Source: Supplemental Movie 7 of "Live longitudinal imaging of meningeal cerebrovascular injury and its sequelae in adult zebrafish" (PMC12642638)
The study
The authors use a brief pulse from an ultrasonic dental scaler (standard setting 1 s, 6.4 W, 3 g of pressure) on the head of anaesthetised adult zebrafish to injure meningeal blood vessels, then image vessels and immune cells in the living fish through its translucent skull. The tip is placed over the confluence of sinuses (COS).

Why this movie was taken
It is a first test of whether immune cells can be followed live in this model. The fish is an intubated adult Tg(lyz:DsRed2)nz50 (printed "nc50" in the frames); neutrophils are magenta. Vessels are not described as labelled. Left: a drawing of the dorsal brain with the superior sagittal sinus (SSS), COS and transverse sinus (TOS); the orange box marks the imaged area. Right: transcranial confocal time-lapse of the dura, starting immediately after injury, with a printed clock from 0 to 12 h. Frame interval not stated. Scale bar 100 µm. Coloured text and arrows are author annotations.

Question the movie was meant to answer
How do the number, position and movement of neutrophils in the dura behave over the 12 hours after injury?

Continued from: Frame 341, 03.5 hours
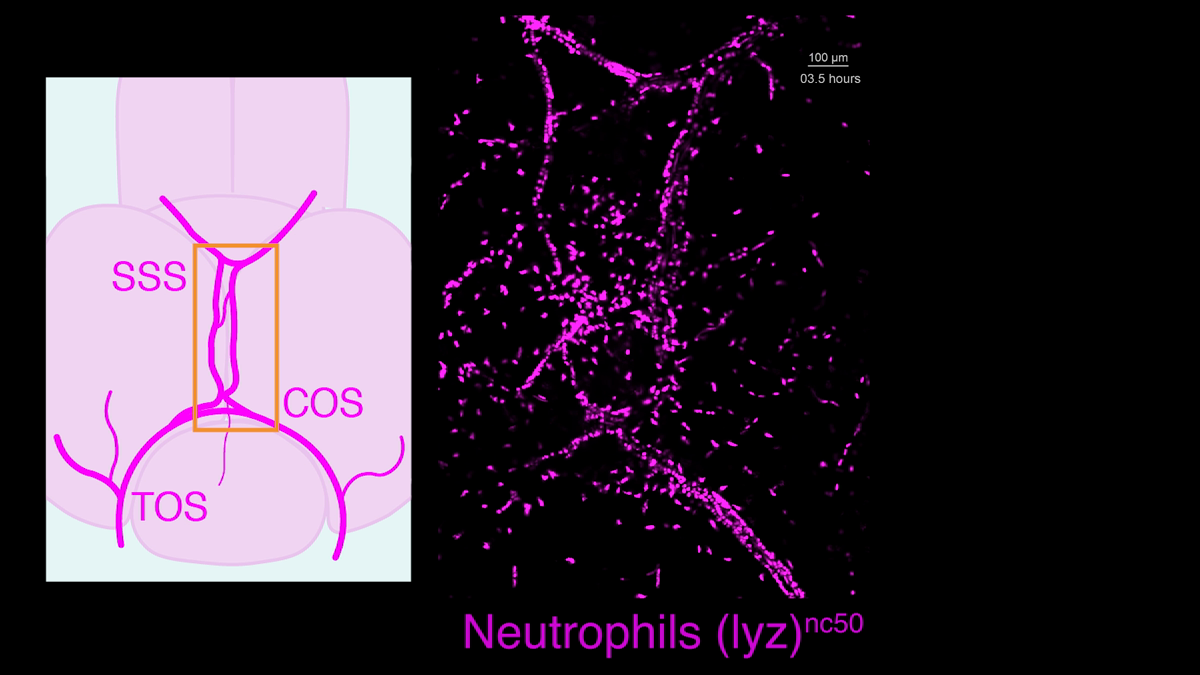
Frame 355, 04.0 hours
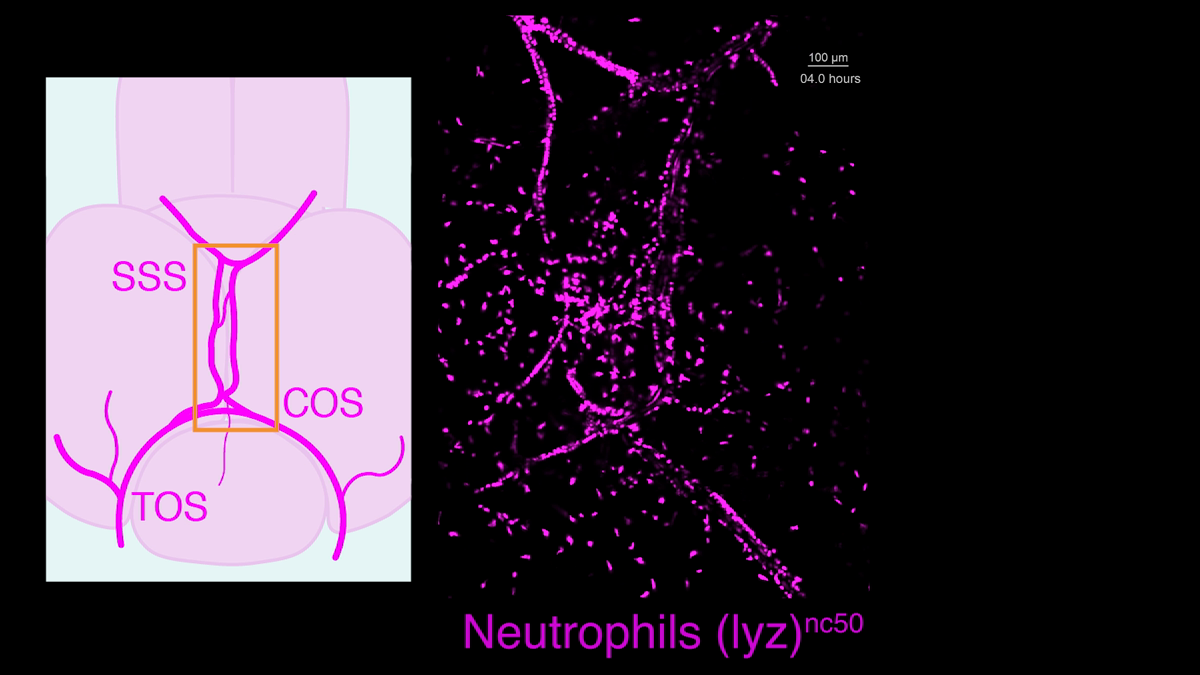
Two neutrophil populations are now easier to tell apart: cells moving through vessels, whose rows come and go, and a dispersed population that persists and is probably in dural tissue. At 3.7 hours the rows through the junction, its side branch and the curve nearly vanish, yet a broad patch of irregular, separate cells remains between the channels. By 3.8 hours the diagonal path and side branch are packed again, and by 4.0 the diagonal row has broken up. A patch that stays while the rows empty strengthens the case for exit, although no crossing is seen.

Vessel traffic remains intermittent. The anterior row on the clump's side again fades out near its fork at 3.7 and 3.8 hours, with cells in the lateral branch, and reaches only a little farther at 4.0. At the confluence, neutrophils gather densely at 3.7 hours, then re-form into rows; by 4.0 streaks join it to the opposite channel, probably cells in faster flow, though one scan cannot show which way they go. One transverse sinus gains a long single file and the other thins. Scattered cells behind the confluence stay about as numerous as at 3.5 hours, so probable tissue entry is not confined to the junction.

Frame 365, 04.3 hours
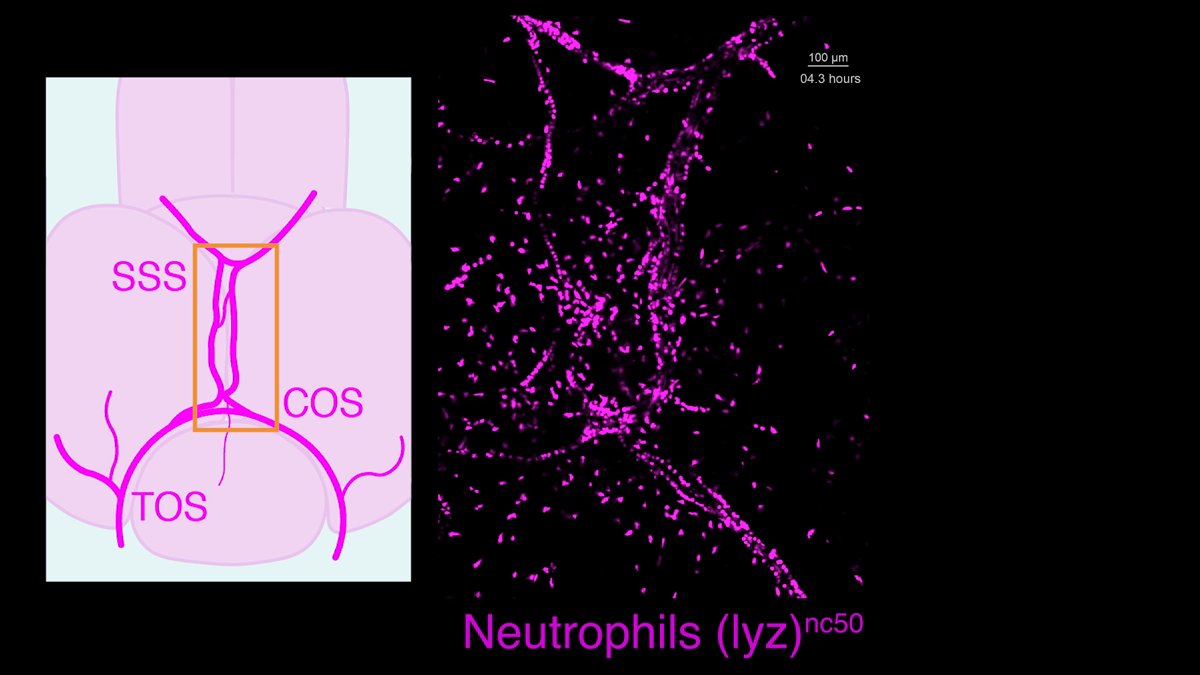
Neutrophils now form two dense gatherings, one at the junction and one at the confluence, while blood still moves through the neighbouring sinuses. The loose patch at the junction draws together by 4.3 hours into a tighter cluster with elongated cells around its edge. At the confluence, where cells have also gathered in earlier scans, the short rows at 4.2 hours become a mass wider than any single row, the densest there so far. Swarming, in which neutrophils attract one another, could explain both, but so could cells slowing where channels meet; the junction clump has dispersed before, so persistence is the test.

In the opposite sinus channel, bright rounded cells line the sides while faint streaks run between them, supporting slow wall contact around faster central flow. The transverse sinus, packed at 4.2 hours, opens into two rows, as expected if rolling cells move on. The anterior row on the junction's side again reaches the cluster in thin single file, so cells once more pass beyond its fork. Scattered neutrophils persist between the channels.

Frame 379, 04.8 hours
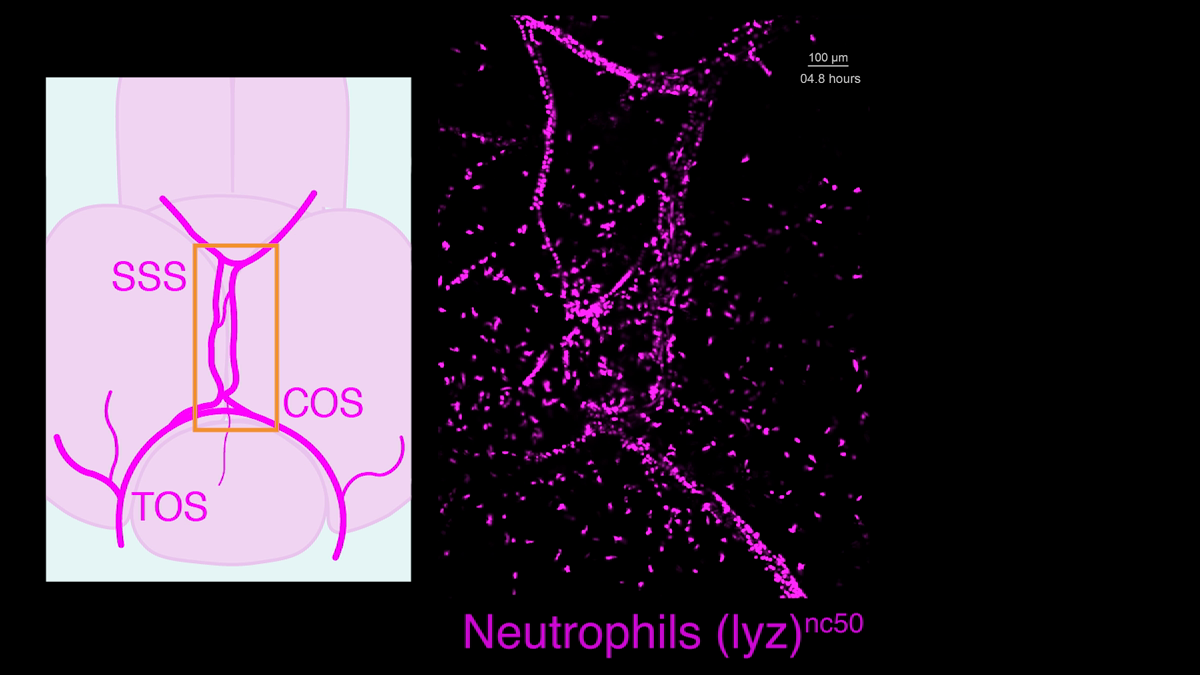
Neutrophils at the confluence partly pass the persistence test: the mass seen at 4.3 hours is still dense at 4.5 and looser by 4.8, made of short rows, but it only falls back to about the level it had before the peak. A standing gathering whose cells slow where channels meet, with surges on top, fits better than either a lasting swarm or complete clearance.

The junction behaves as a vascular meeting point too. The diagonal path refills at 4.5 hours and cells line the curve at 4.7; by 4.8 a compact clump sits where the anterior row, diagonal row and side branch converge. Its shape follows the vessels, so much of it is probably intravascular, perhaps held briefly by adhesion or sluggish flow. The anterior row breaks before the junction at 4.5 hours and reconnects afterward, again showing intermittent passage.

Separate, irregular neutrophils persist between the channels and behind the confluence through these changes, supporting a dispersed tissue population, although no exit is seen directly.

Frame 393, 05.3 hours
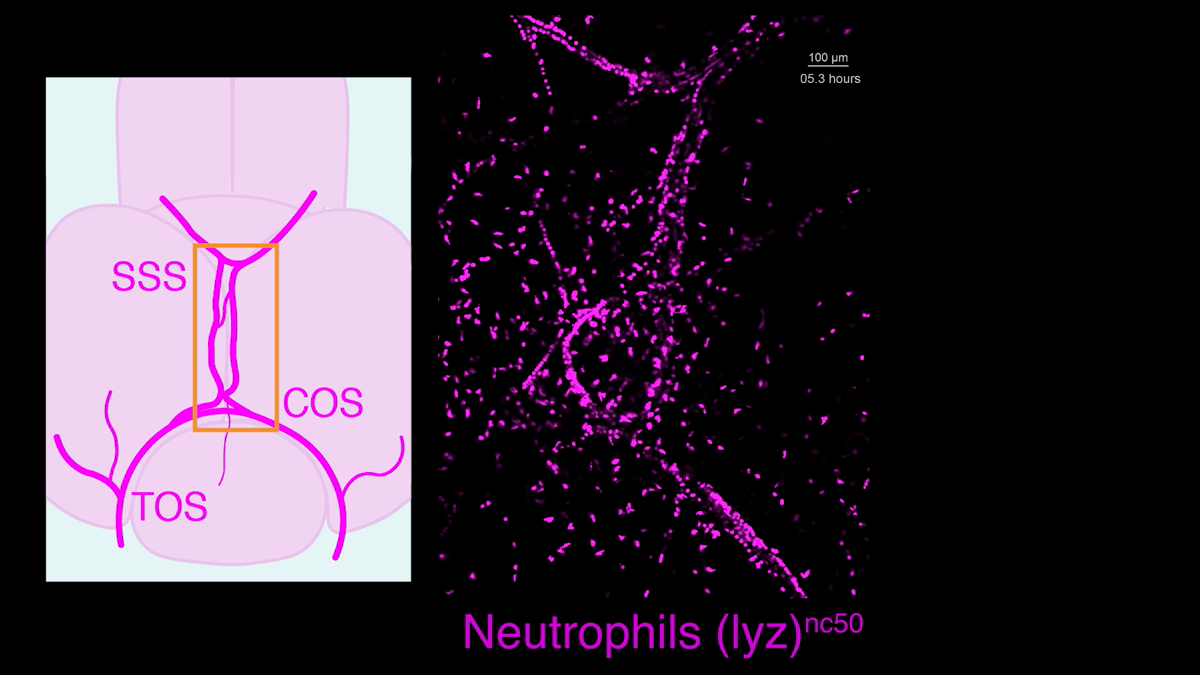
Neutrophils are still being routed through the sinus network in bursts, and much of the junction clump proves mobile. At 5.0 hours they pack the diagonal path and line the curve toward the confluence; by 5.2 both rows have largely emptied, leaving a small clump, while cells crowd the posterior part of the opposite channel. By 5.3 the clump is gone and a dense row fills the curve. Release of briefly held cells toward the confluence would fit, but fresh arrivals could also make that row.

At 5.2 hours a single file passes beside the clump into the side branch. My earlier picture of the anterior row, diagonal path and side branch all converging in one clump may therefore be too simple: the anterior row may supply the side branch along a partly separate route.

Streaks converging where the anterior branches meet indicate faster flow there. Irregular cells persist between the channels and behind the confluence without a clear increase, so the probable tissue population outlasts these surges.

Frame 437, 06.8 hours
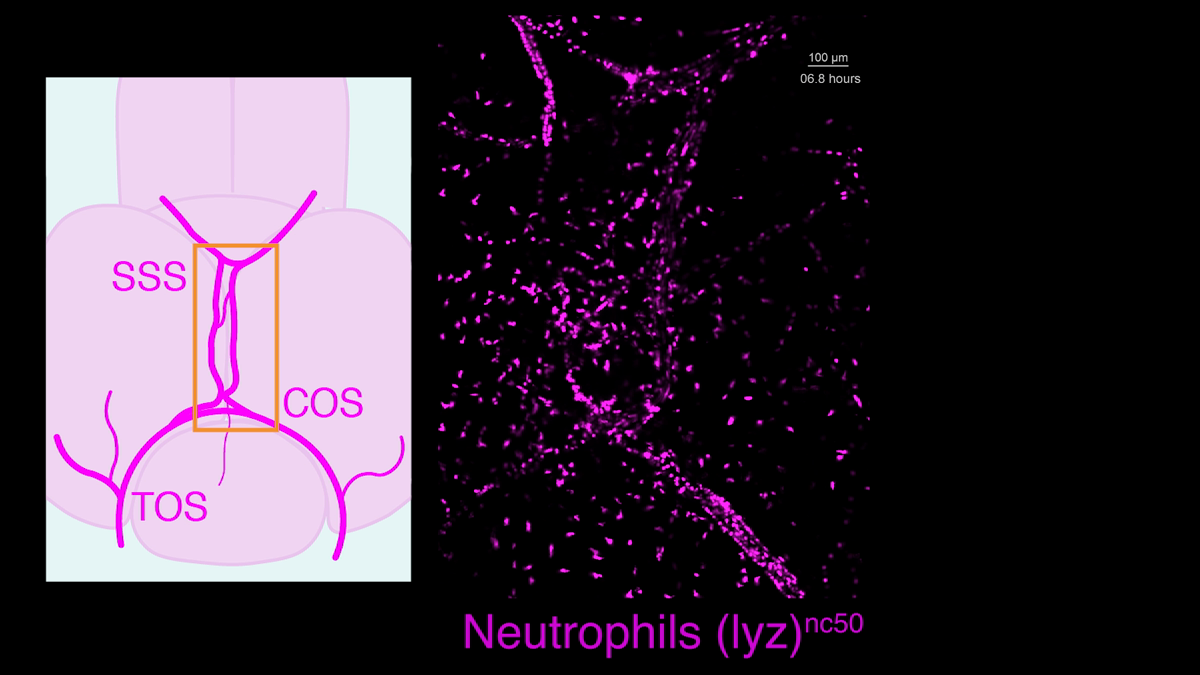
Neutrophils keep passing through the vessels at the junction in surges, while a first small group appears to be held firmly outside the main rows. They line the diagonal path and pack the curve at 5.5 hours; the curve nearly empties at 6.0, is lined again from 6.2 to 6.7, and by 6.8 is filled only at its end near the confluence. The transverse sinus stays crowded throughout, so recruitment has not ended.

Between the channels, beside the opposite one and anterior to the diagonal path, a compact group about 30 µm across holds the same place in every scan from about 5.8 to 6.8 hours. Neighbouring cells and rows change around it, so firm arrest, in tissue or in a small side vessel, explains it better than slow flow.

The opposite channel changes from bright, rounded cells to faint streaks, suggesting less wall contact or faster flow, but scattered cells on that side also dim, so a regional change of depth or focus probably contributes. The gathering at the confluence persists even while the curve empties, then loosens slightly by 6.8, which suggests cells are slowed there. At 6.5 hours the diagonal path and side branch fill together while the anterior row stops short, so these two vessels probably connect directly. Irregular cells remain crowded around the junction, consistent with tissue residence.

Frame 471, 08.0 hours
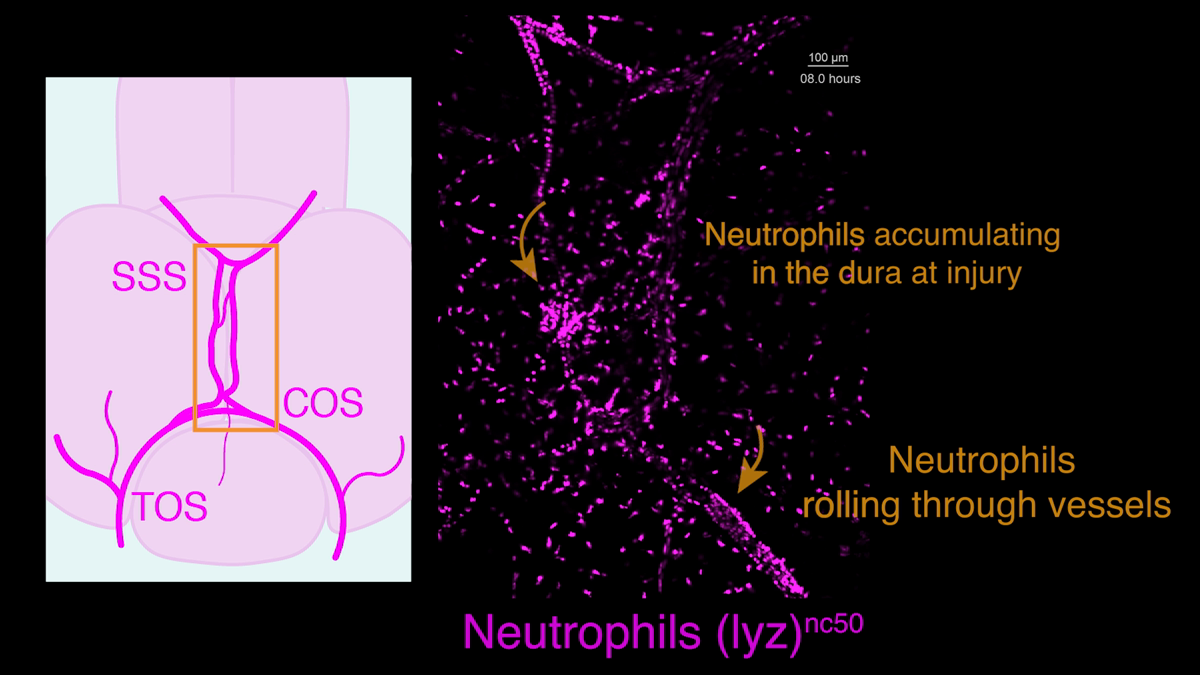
Neutrophils are concentrating at the junction as the rows leading to it empty, so this clump is a better candidate for retention at the wound than the earlier ones. From 7.0 to 7.7 hours they again fill the curve, and the diagonal path is lined by 7.7, so surges through the central vessels continue. A clump forms where the two meet at 7.8 hours; by 8.0 both rows have largely emptied, leaving a compact, rounded cluster wider than either row.

The authors label this as accumulation in the dura at the injury. Swarming around damaged tissue or a leak would fit, with vessel arrest or clot trapping as alternatives. Earlier clumps here dispersed, so one scan cannot establish lasting accumulation.

Meanwhile the anterior row extends toward the cluster in single file, and rounded cells still crowd the transverse sinus, which the authors mark as rolling. Neutrophils are therefore still passing through the blood here. The small group beside the opposite channel keeps its place in every scan. The confluence gathering is looser than at its peak, so retention currently looks stronger at the junction.

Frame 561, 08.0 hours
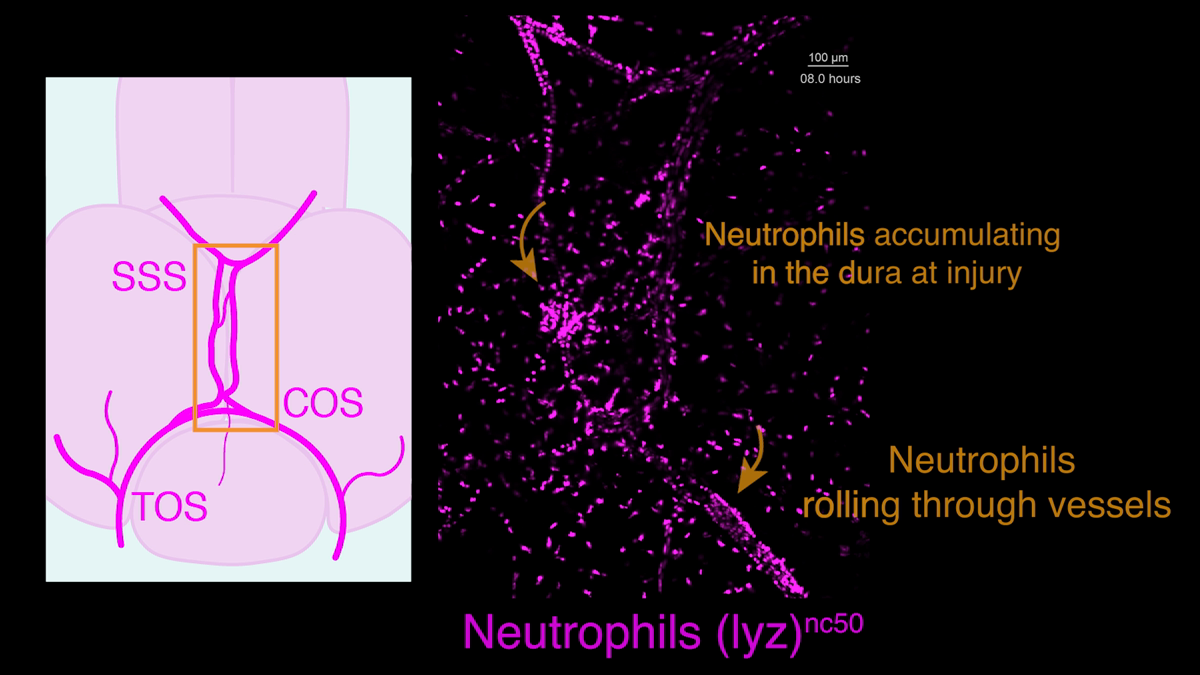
The neutrophils show no response in this interval: the clock stays at 8.0 hours and every cell keeps its place, so this is one scan held for the labels. The stillness adds no evidence that the junction cluster is being retained, or that cells in the transverse sinus are rolling.

The held scan does show where the cells have gathered. The cluster is roughly 110 to 150 µm across and lies along the sagittal sinus, nearly 300 µm anterior to the confluence, where the tip was centred, while the confluence itself holds only a loose group. The vessel damage may therefore have been greatest at the junction, but without a vessel or leak marker, a branch point that slows cells remains possible. Separate neutrophils now lie on both sides of the sinuses and behind the confluence, far more than in the first scan. If they are in tissue, they should outlast further filling and emptying of the rows.

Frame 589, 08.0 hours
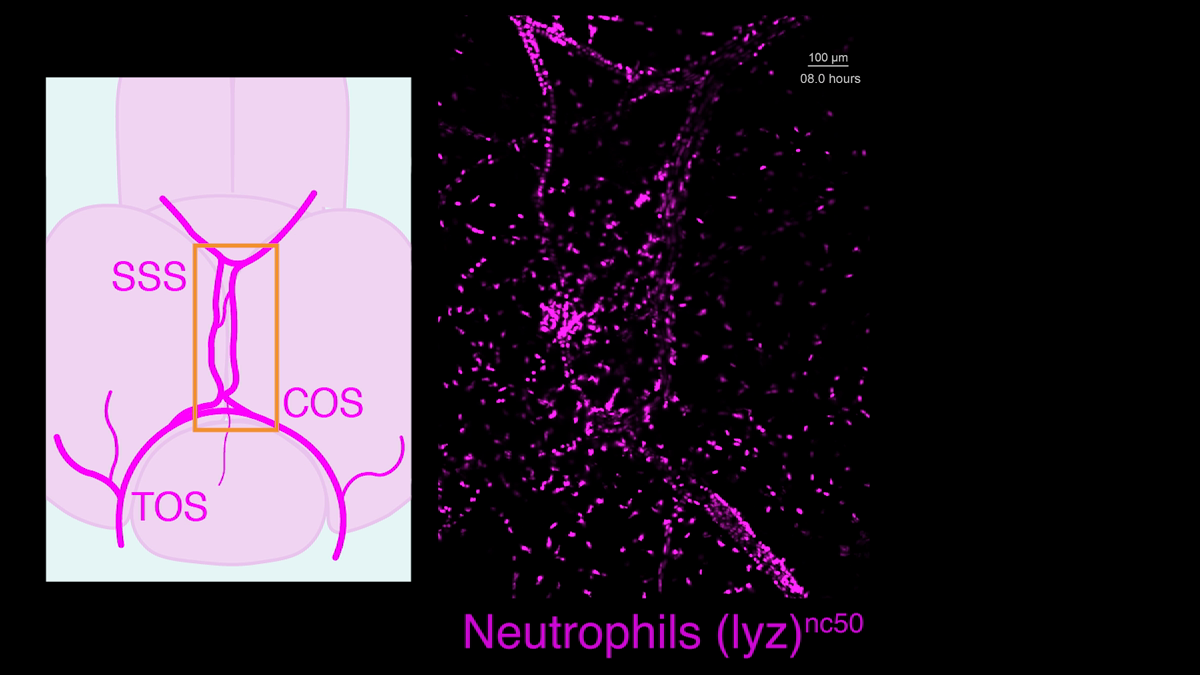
The neutrophils show no response in this interval. The clock stays at 8.0 hours and every cell holds its place while the authors' labels fade, so this is still the same scan and says nothing more about retention or rolling.

With the labels gone, separate neutrophils are visible lateral to the transverse sinus and opposite channel, thinner than around the junction but present, so the dispersed population is densest near the cluster without being confined to it. At the cluster, a sparse line of cells leads in from the anterior row and another continues toward the confluence. Some neutrophils may therefore still pass through or beside it, which would argue against a complete clot there, although one scan cannot show flow. If the cluster marks the wound, it should keep its position and mass as these lines fill and empty; if it is a vascular pile-up, it should break up as the earlier ones did.

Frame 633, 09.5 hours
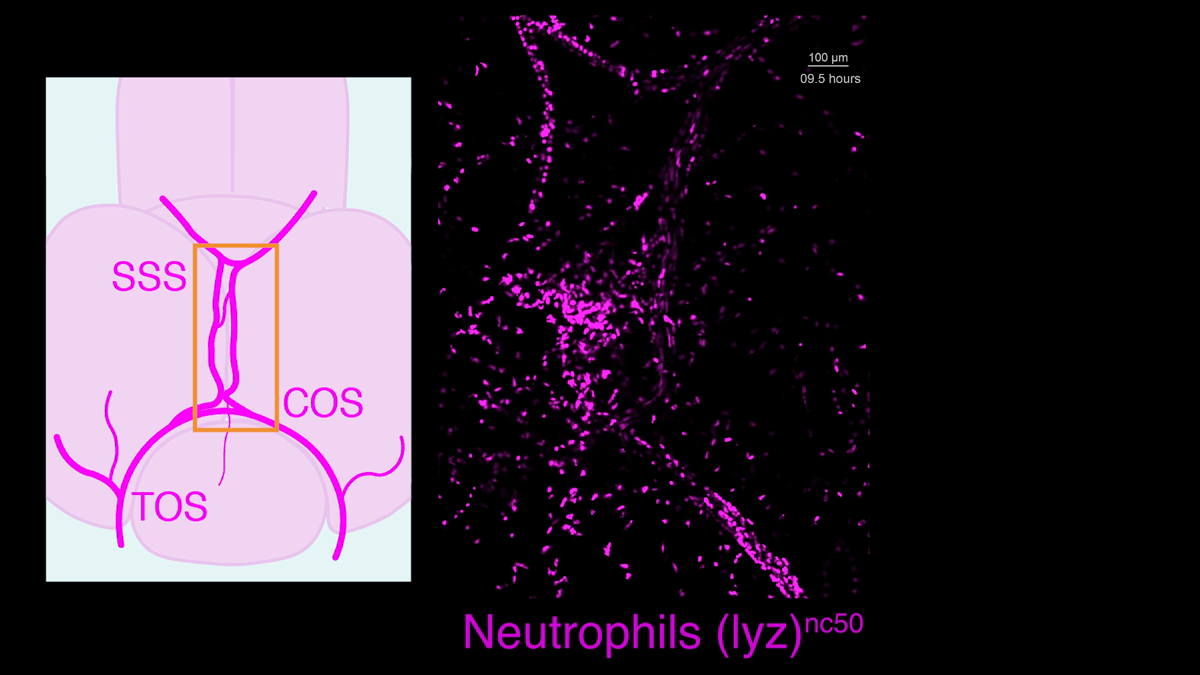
Neutrophils are now held at the junction in a mass too broad to be a pile-up inside one vessel, which strengthens the case for accumulation in the dura around the damaged vessels. The cluster partly fails the persistence test at 8.2 hours, when it loosens while cells line the curve and the opposite transverse sinus. It has largely re-formed by 8.3, however, and from 8.7 to 9.5 keeps its place while changing shape, ending as an irregular mass with a lateral arm and cells trailing toward the confluence.

Growth continues although the anterior row mostly stops short, so crawling from nearby tissue probably contributes. Scattered cells behind the confluence become about a fifth fewer, as convergence would predict, but those beyond the opposite channel do not fall in number; they only dim, together with that channel, whose rows fade to thin streaks. Depth or focus on that side has probably changed, so its fading need not mean less traffic, and no tracks show direction.

The small group beside the opposite channel still holds its place, now for more than three hours, showing that firm retention is not limited to the junction. The transverse sinus stays lined, so passage by blood continues.

